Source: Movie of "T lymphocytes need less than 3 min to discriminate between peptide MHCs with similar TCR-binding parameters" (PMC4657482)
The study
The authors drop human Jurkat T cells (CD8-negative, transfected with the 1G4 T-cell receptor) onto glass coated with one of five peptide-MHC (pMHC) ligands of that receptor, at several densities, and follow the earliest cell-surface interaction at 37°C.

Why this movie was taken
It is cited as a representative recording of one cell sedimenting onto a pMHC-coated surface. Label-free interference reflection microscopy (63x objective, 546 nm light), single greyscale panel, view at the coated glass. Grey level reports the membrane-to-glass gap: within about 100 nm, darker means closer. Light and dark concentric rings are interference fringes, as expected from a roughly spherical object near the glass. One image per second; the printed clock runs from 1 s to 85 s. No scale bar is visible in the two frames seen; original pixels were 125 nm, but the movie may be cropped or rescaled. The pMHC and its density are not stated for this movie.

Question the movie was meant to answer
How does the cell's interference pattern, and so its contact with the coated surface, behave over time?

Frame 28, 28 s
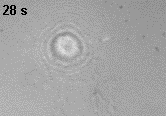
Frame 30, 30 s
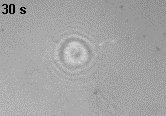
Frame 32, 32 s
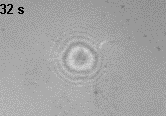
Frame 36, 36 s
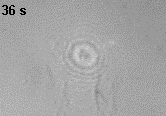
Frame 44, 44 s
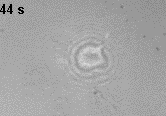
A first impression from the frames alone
The landing site is marked by a bright streak about 16 s before the first dark spot appears. Seen: from 28-30 s a thin bright streak appears over previously bare-looking glass. Its inner end then stays close to one place against the specks while the cell approaches; the outer part swings. The later dark spot and permanent contact form within a small fraction of a ring width of that inner end. Inference: a long cell process may be held near the glass there, bright because it is about 100 nm up, before its tip or base comes closer and turns dark. A pre-positioned process that chooses the capture site would put the start of the interaction well before the visible contact.

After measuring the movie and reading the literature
T cell touches down beside a surface-grazing streak
In the one cell filmed, a thin bright streak appears ahead of a drifting T cell about 17 seconds before the first dark spot, and both that spot and the lasting contact form beside the streak's inner end, but one unlabelled cell cannot show that the streak is a cell process or that it chose the site.

This rests on one cell in one movie. The decisive tests, a membrane dye, a side view and a second cell, cannot be run here.

A Jurkat cell drifts above pMHC-coated glass as a set of interference rings. The first reader saw a bright streak ahead of it marking the later landing site. The streak is real: absent through frame 25, faint at 26-27, and 8 to 10 noise units from 28 to 33 where blank regions reach 2 to 3. Its sectors exceed 10 grey levels in 26 of 36 frame-sectors against 8 of 178 elsewhere.

Its link to the site is looser than stated. The inner end is 8-11 pixels from the later dark spot at 28-30 s, 2.8-4.2 pixels at 31-35 s and 2-3 pixels at 39-40 s; that is 7 of 18 frames, and in the others only a part 7-12 pixels away is traced. Rings are 5.5-8 pixels apart. A random perimeter point would be as close 5 to 14% of the time, depending on the frame chosen, and the streak points 13-26 degrees off the spot. Position alone is weak evidence.

Continuity is better evidence. At 41-43 s the inner blob fuses with the first bright ring and dents it. A dark spot follows at (103,50), the darkest local feature in 7 of 7 frames at 45-51 s, fades during a focus dip, and returns there to become part of the lasting contact. It is 13 pixels off the fringe centre, so I infer a local bulge. A streak recurs nearby at 65-70 s. A cell process or membrane deformation is favoured over debris, not proven.

That it chose the site is untested. The bright peak moves somewhat less relative to the glass than to the cell, and the cell slows just before the spot. But the outer part swings, the cell had slowed and restarted earlier, and rolling would look the same. The early spot is no darker than the fringes at 45 s and, by my estimate, above the paper's 34 nm criterion.

None of the seven source figures shows a process ahead of a cell. The paper says blood lymphocytes probe with filopod-like protrusions while these cells showed whole-membrane deformations. The nearest work I opened, from the same group, has microvillus tips making the first contacts before spreading. What is left is one example of a visible streak seconds before, and beside, the touchdown.

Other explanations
1. Process tip held on the glass that selects or anchors the landing site (the first reader's inference), about 15%; cause is untested. For: the bright peak varies less in laboratory coordinates (sd 3.8, 2.7 px) than relative to the cell (5.8, 3.7 px), and the cell slows to 0.8 px per step after 43 from 2.5-3.1. Against: modest difference; peak jumps between inner and outer blobs; outer part swings; the cell slowed already at 33-38 (1.2 px per step) then restarted; the spot is not on the bright shaft.
2. Rolling or reorientation bringing down a side with a pre-existing protrusion: compatible with the best explanation and able to mimic a held tip; not separable from it here.
3. Unrelated fibre or debris overtaken by the cell, about 15%. For: separate at first, swings, perimeter coincidence 5-14%. Against: fusion with the ring, dent, recurrence at 65-70.
4. Imaging artefact (dither, focus, jitter, a stray fringe), about 5%. Against: 8-10 sd, absent in other sectors and in earlier well-focused frames.

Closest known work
Nearest: PMC4361759 (opened, matching passages), same group: summarises that primary T lymphocytes first touch model surfaces with spots of about 0.4 um, read as microvillus tips, lasting sub-second to over a minute, before spreading. Same: protrusion contact before spreading. Left as new: only a longer streak seen outside the cell's rings about 17 s before the spot, beside the place that later holds, in one Jurkat cell.
PMC10036606 (opened, passages): Jurkat-line cells make close contacts through microvilli on bilayers; labelled; no process ahead of landing. 
PMC8222282 (opened, passages): brief microvillus contacts precede a stable synapse; no landing site on glass. 
PMC7922487 (opened, passages): same pMHCs and IRM; first contact then spreading; no streak in the passages read. 
PMC3791455 (opened, passages): macrophage filopodium holds a bacterium, then a lamellipodium protrudes there; other cell and target. 
PMC7281675 (opened, abstract and introduction passages): platelet filopodia precede lamellipodia, with IRM; other cell. 
PMC4928115 (abstract opening only): slings in front of rolling neutrophils under shear.

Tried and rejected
Fixed inner end through 28-45: rejected, 7 of 18 frames only. Focus or jitter artefact: wobble recurs about every 18 s and explains fading at 36-38 and perhaps the spot's loss at 53-56, not the streak. Stray fringe: rejected by sector comparison. Firm tether: speed changes do not line up cleanly with the streak. Proximity as proof: perimeter null gives 5-14% for one event. Low-threshold tracing merged with fringes and stopped with an index error after frame 70. The dark-area curve is contaminated by dark rings before about 60 s. My first draft's 5-6 px distance at 31-35 was window-limited; half-maximum tracing gives 2.8-4.2 px.

